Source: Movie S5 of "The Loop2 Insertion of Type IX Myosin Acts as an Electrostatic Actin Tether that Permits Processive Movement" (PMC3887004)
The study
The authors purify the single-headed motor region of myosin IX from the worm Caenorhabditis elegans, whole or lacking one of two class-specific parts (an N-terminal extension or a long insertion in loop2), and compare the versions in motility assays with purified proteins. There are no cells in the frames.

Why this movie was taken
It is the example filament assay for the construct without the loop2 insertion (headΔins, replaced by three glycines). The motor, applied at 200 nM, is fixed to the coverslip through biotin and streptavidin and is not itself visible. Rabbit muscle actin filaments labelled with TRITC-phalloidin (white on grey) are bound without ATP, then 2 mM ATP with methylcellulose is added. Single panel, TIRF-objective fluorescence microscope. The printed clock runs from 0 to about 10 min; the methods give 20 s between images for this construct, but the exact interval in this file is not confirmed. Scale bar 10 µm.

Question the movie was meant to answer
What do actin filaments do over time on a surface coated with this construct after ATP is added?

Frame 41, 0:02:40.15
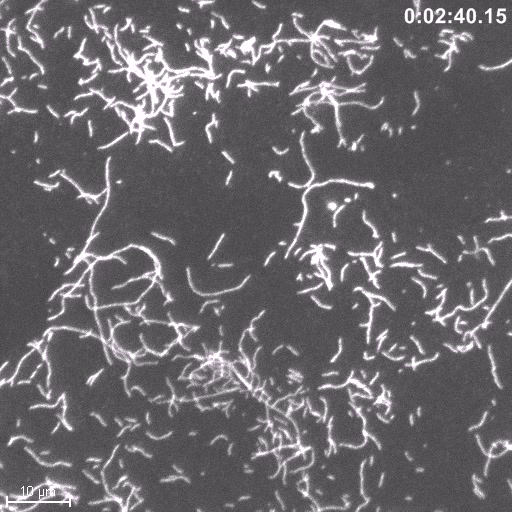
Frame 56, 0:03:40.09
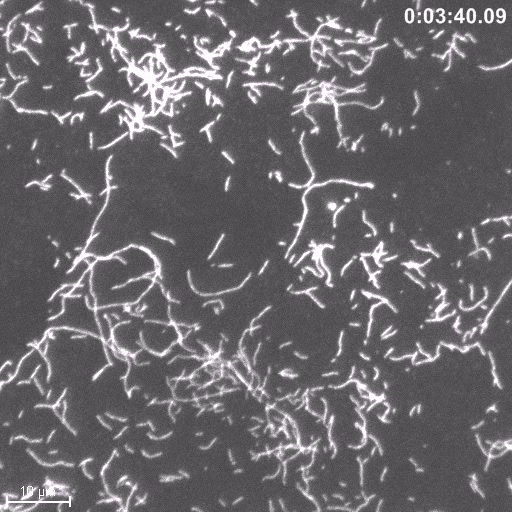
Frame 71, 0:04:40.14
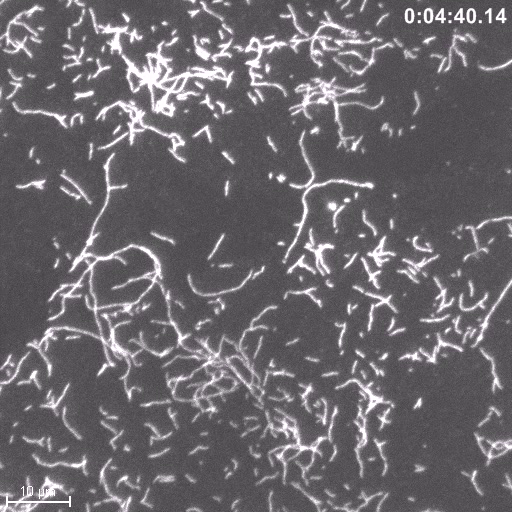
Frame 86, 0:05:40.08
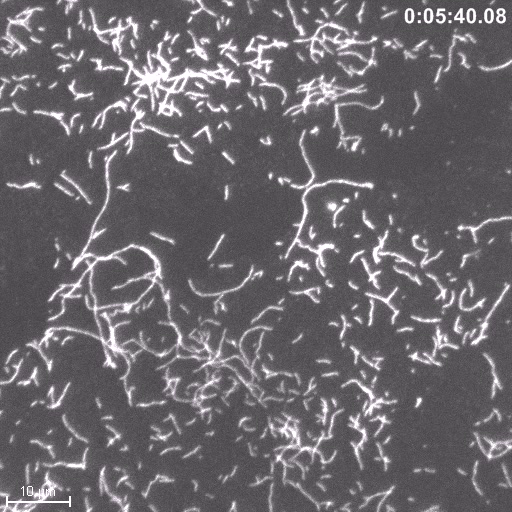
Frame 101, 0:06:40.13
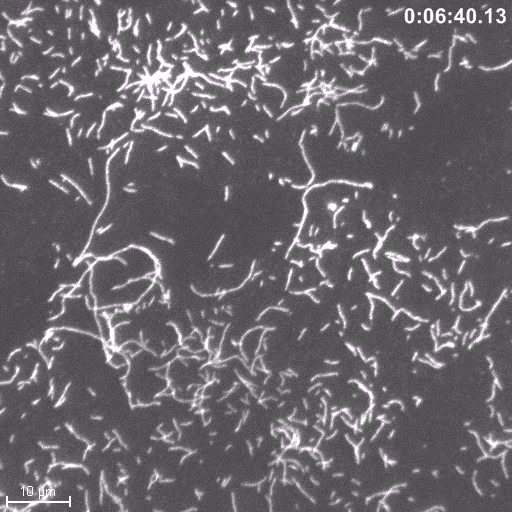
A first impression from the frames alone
A second short rod appears to run into the front of the lone filament before it stalls. The notes attribute the stall to a fixed tip and the 3 µm stub to buckling and snapping. The close-ups show a separate short rod just beyond the front at 2:40. It shifts by very roughly 2 µm toward the front over the next minute or two, and the two form a Y by about 5:00. The Y later becomes the bright knot. The obstacle may therefore be an oncoming filament held by its own motors, not only a dead head. The final stub could contain this rod, and the 13 µm length measured at 6:40 may include part of it. The approach and Y are seen; the head-on collision and the stub's identity are inference.

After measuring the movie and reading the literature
Oncoming rod snags and breaks short of filament
In the one encounter seen, a short actin rod glides toward the front of a longer filament but stops about 1 µm short and breaks into three pieces while the longer filament keeps moving; the longer filament jams nearly three minutes later at another spot, and its bright knot is mostly or wholly its own folded front.

The first reader proposed that the lone curved filament stalled because an oncoming rod blocked its front, and that the rod joined the bright knot and final stub. The approach is real; in this single encounter neither consequence is supported. The cause of the stops cannot be tested in this movie, because motors and defects are invisible.

The file holds 31 exposures 20 s apart. A rod about 3.2 µm long leaves the dense cluster at upper right and covers 1.75 µm between 2:40 and 3:40. The gap between fronts falls from 3.4 to 1.1 µm.

The rod then stops. At 3:40-4:00 its front is still over 1 µm from the other tip, beyond optical blur, and it bends into a knob while its rear keeps advancing. Signals meet only from 4:40, on the long filament's flank. The rod separates into three pieces: one slides back beside the shaft, one stays in place to the end, one glides away. All three are seen outside the knot. Their summed light is 87-121% of the whole rod, depending on mask width.

The long filament does not slow: its tip moves at 8.3 nm/s before 5:00, 14.3 nm/s until 7:20, then 3.5 nm/s. The stall site is about 2.4 µm beyond the stuck piece and was dark beforehand. The tail continues at about 18 nm/s, so the front folds. At the end, rear part plus stub exceed the original filament's light by only 0.6-7.9%, so the stub is mainly folded front, though a small fragment could be hidden there.

Two results limit this reading. The front turned from 45 to about 74 degrees while beside the rod, with a large step at first contact, although the turn began while the gap was still 1.1 µm. The rod may therefore have steered the filament toward the place where it jammed. The knot also creeps about 0.55 µm rather than staying perfectly fixed.

The best account is two separate snags with buckling and breakage; inactive heads are inferred. Another short rod crosses the shaft at about 8:00-9:20, close to the later break, while about two crossings elsewhere did nothing; one case cannot decide this.

The source paper reports speeds and landing rates only. Breakage after tip pinning is quantified for microtubules (PMC9719553), and myosin-driven breakage at sharp bends is known for actin (PMC7948409). This is an ordinary gliding-assay event.

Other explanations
1. Head-on obstacle, as proposed. Against: front gap over 1 µm when the rod stops, no slowing while passing, stall nearly three minutes later and about 2.4 µm on, 3 of 3 pieces seen outside the knot. About 0.05 including a brief touch missed at 20 s sampling.

2. Rod steers the filament onto a bad site. For: turn from 45 to about 74 degrees while alongside, a large step at first contact. Against: the turn starts before contact, at 1.1 µm gap, and thermal searching of the tip could do the same. About 0.15. No control for spontaneous turning was measured.

3. Another short filament sets the break site. A rod of flux about 2,000 arrives from the right, overlaps the stuck piece at 7:20-7:40, lies on the shaft near (252,270) at 8:00-8:40, appears as a left spur and is separate at 10:00 with flux 2,124. Break opens within about 0.5-0.8 µm (1 of 1). Against: about 2 short filaments crossed the same shaft near (222,293) with no break (0 of 2, by eye), though that part was not held from the front. Identity through the overlap is inferred; tracking failed there. About 0.2, and it concerns the break, not the stall.

4. Artefact. Repeated frames, drift and bleaching checked (static rod flux 5,654 to 5,418, one dip to 4,969); too small to matter.

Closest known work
Nearest: PMC9719553 (opened). Microtubules on kinesin: 111 of 116 breaks followed pinning of the leading tip, attributed to a defective motor or dust, with buckling just behind the tip. Same sequence; different filament and motor.
PMC7948409 (opened): actin on heavy meromyosin is bent, buckled and fragmented by motor forces, usually at sharp turns. Same filament; bulk counts rather than a traced filament.
PMC6494787 (opened): dead heads as obstacles to gliding actin; no knots traced.
PMC12056559 (not opened, abstract): simulated filaments pinned at one end.
Left as new: only that the sequence is seen with a class IX motor lacking its loop2 insertion, which adds no mechanism.

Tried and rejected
Slowing of the long filament at the encounter: not found. A high tail threshold gave a false jump at exposure 25; the 31 nm/s tail value in a check is an artefact and not used (corrected). Flux repeated with equal masks of three radii because the first comparison mixed radii; the agreement became looser. Heading measured rather than judged by eye; it went partly against my reading. Tracking of the third rod failed during overlap. A fluorescent obstacle at the stall site before arrival: none. Not run: frequency of coils, spontaneous-turn control.

